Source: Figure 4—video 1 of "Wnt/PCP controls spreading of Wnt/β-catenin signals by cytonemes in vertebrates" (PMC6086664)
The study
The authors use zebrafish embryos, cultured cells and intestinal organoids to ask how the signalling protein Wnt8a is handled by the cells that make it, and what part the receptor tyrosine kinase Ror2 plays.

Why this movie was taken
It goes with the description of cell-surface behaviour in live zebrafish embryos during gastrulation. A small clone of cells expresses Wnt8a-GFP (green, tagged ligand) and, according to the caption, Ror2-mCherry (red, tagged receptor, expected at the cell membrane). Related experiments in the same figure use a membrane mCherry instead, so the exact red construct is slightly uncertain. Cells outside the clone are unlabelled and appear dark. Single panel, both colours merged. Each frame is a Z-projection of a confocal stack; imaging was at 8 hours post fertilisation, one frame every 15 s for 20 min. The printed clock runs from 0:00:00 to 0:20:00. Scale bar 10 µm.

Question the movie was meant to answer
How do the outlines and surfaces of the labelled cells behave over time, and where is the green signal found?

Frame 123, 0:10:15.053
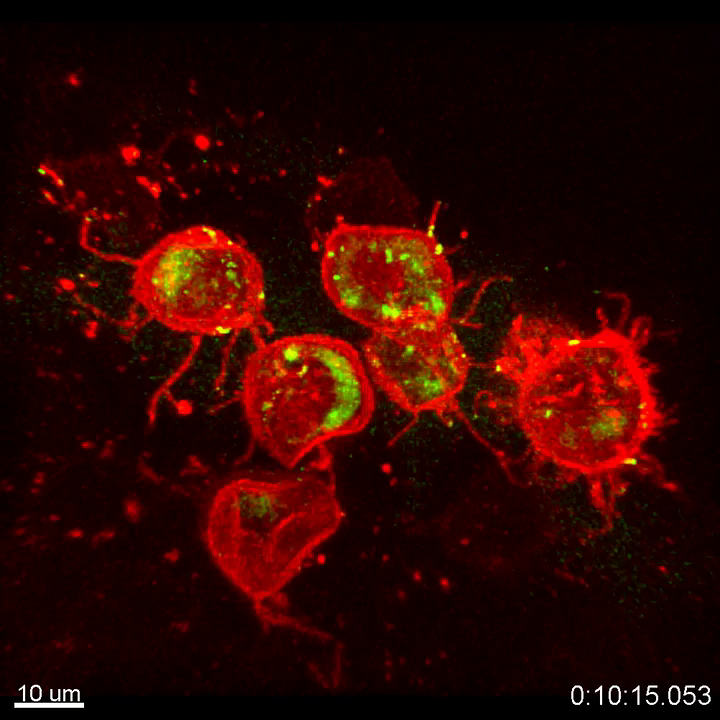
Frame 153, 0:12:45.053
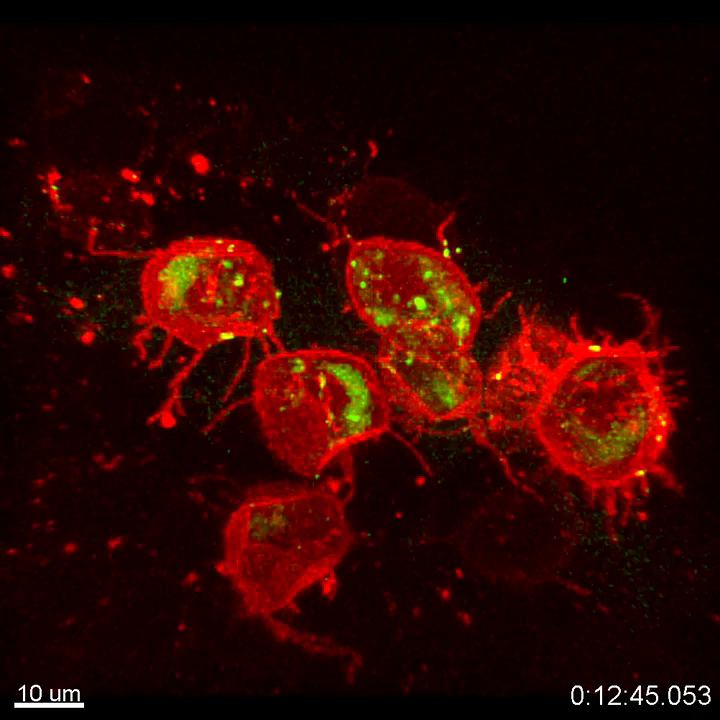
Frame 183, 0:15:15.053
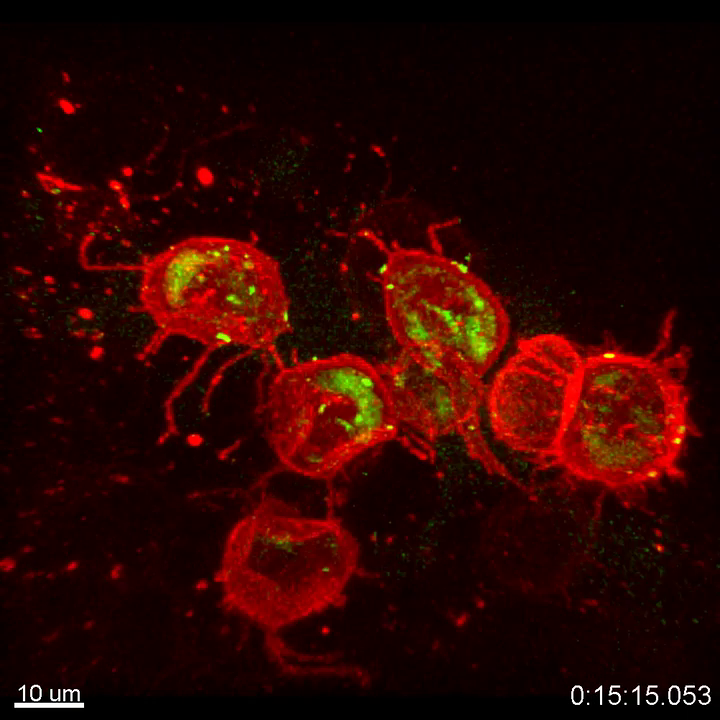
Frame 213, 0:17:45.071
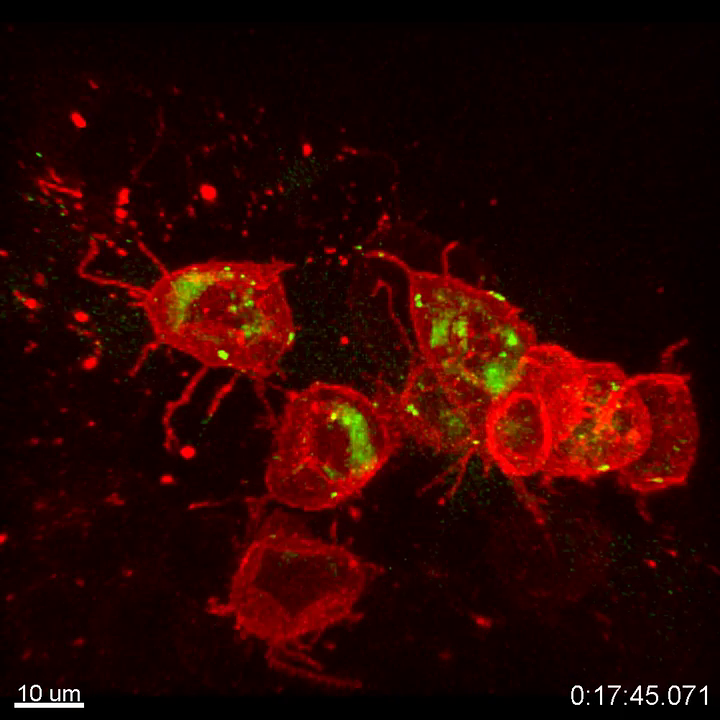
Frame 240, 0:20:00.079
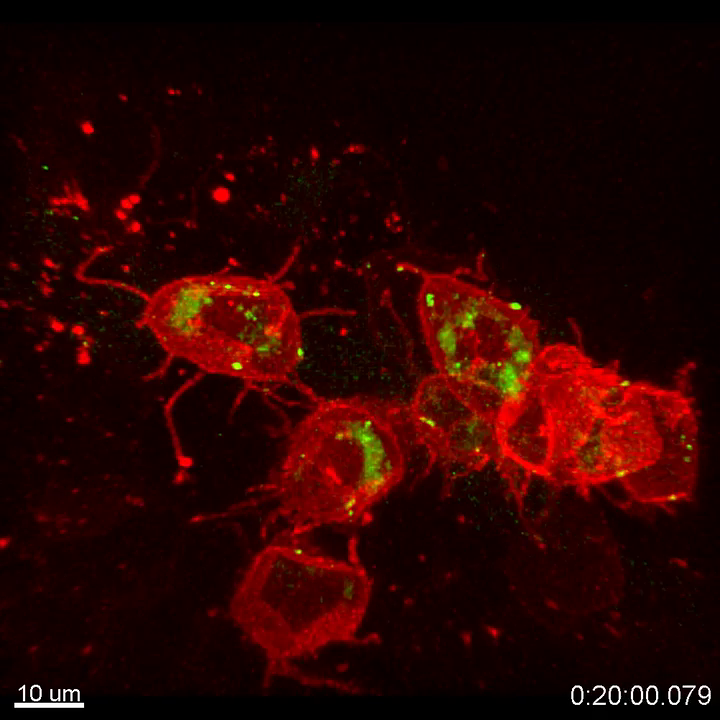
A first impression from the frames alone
A new process grows out beside a Wnt8a membrane cluster that was already there, then its base and the cluster separate. Frames: a bright Wnt8a punctum sits on this flank in the sampled frames before any process is there (about 15:15 to 17:30). By 18:15 a new process leaves the membrane at or right next to it and grows to over 10 µm. By 19:15 to 20:00 the base lies a few µm from the punctum, so the cluster does not stay strictly at the base as note 8 implied. Knowledge: in zebrafish, Wnt8a clusters have been linked to the start of signalling filopodia, and Ror2 is linked to actin control. Inference: a ligand-receptor cluster may mark or nucleate the site without being needed afterwards. One event could be coincidence, because this cell carries several edge puncta.

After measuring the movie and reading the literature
Process sweeps past a membrane Wnt8a spot
In the one event examined, a thin process that seems to sprout beside a bright Wnt8a spot on a zebrafish embryo cell probably sweeps past it, because when first seen its line runs on at least 3 µm beyond the spot inside the cell's outline; in this clone 6 of 64 new processes appeared within 1 µm of a spot, about what chance predicts.

This rests on one event in one cell, and the test that would settle it, following the process in depth, cannot be run on a projected movie.

The cell on the left carries a bright Wnt8a-GFP spot on the flank facing its upper neighbour, in 18 of 18 sampled frames from about 5 min onward. Between frames 216 and 219, one 15 s step, a thin red process becomes visible beside it. It is 4.8 µm long outside the outline when first seen and 12.7 µm 30 s later. By the end it crosses the outline 5.7 µm above the spot. No green above background rides on it in 4 of 4 frames. So the sequence the first reader saw is real.

Its starting point is not established. When first seen, the line does not end at the spot but runs on at least 3.3 µm inside the projected cell. The same measurement at 85 other points on the outline gave a maximum contrast of 36.6, against 75.0 here. The crossing point then moves up the flank while the spot barely moves. My inference is that a process rooted lower down, or above or below the edge, swung past the spot, and that flattening depth into one image made this look like birth and then separation. Against this, the inner line stands out at only 1 of 8 time points, follows the old lower edge of the flank, and bends relative to the outer part. A real start near the spot remains possible.

Do processes tend to appear near spots? In four cells, 6 of 64 automatic births lay within 1 µm of a spot, against 5.7 expected (p=0.51), and other green thresholds agree. Among the 39 long-lived births there were 6 against 3.2 expected (p=0.09), a weak hint the other way. The test would almost surely detect an extra 20% of births at spots, but not 5%. The movie therefore neither supports nor excludes a modest role for clusters.

The source paper already proposes that Wnt8a-Ror2 clusters initiate cytonemes and ride at their tips, and Figures 2 and 4 with their supplements give no start-site statistics. In 0 of 2 other movies did I see this sequence. An earlier study saw Wnt8a spots enter filopodia, and sideways-moving filopodia are known. A start-only cluster would be new; I give it 8%. What remains is a caution: in projected stacks, a process crossing the outline at a spot need not have begun there.

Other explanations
1. True birth at the cluster, then the base slides away: about 12%. For: crossing meets the punctum at 219; weak excess among long-lived births, p=0.08-0.09 in 2 of 3 green thresholds. Against: ridge beyond the punctum; no excess over all births, 6 of 64 against 5.7.
2. True birth near the cluster by chance: about 20%. For: 16% of the free outline of this cell lay within 1 µm of a cluster at that time; from 225 the process ends at the outline. Against: the ridge at 219.
The ridge being a membrane fold or lamella edge would favour 1 or 2. For: position on the old flank edge, one time point only. Against: 75.0 contrast against a control maximum of 36.6, and continuous with the process.
3. Pure file artefact (duplicates, saturation, drift): about 3%. Duplicates are real but do not create the process, and the process and punctum move relative to each other within one cell.

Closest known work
Nearest: PMC6086664 (opened, source). Same: membrane clusters said to initiate cytonemes. Differs: there the cluster goes to the tip; here it stays and the process is probably rooted elsewhere. What is left as new is only an unproven start-only cluster.
PMC8816744 (opened, review): restates that cytonemes start at WNT8A-ROR2 cluster sites, with TOCA-1, and that clusters enter the tip.
PMC3888416 (opened): Wnt8a puncta move from the cell surface into filopodia and stay at tips; this punctum does not enter.
PMC8024337 (opened): Wnt8a/Ror2/Vangl2 tip complex; no base event in passages read.
PMC10764289 (opened): Wnt5b-Ror2 on cytonemes; no base event in passages read.
PMC2910478 (opened): filopodia moving sideways along a cell edge, in another setting.
Stanganello 2015 was not found as open full text.

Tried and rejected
A first polar outline tracker locked onto the wrong edge and was discarded; watershed masks replaced it. An inner ridge at 216, suggestive by eye, did not stand out and is not used. The blind line search put the 219 ridge second (46.5; first 52.1, a fold also seen at other times), and folds reach 66.3 at frame 204, so straight ridges of similar strength exist deeper in the cell; the outline-point control is the fairer test. A check printed nothing. Birth test at green thresholds 80, 110, 150: 6 of 64 against 7.2, 6 against 5.7, 5 against 4.3 (p=0.76, 0.52, 0.44). Its simulated power is 0.98-0.99 if an extra 20% of births were at clusters, 0.68-0.75 at 10%, 0.30-0.35 at 5%, so a small effect would be missed. Births were automatic, in projection, not checked by hand, and restricted where cells merge. Depth, actin reporters and Ror2 mutants could not be tested.

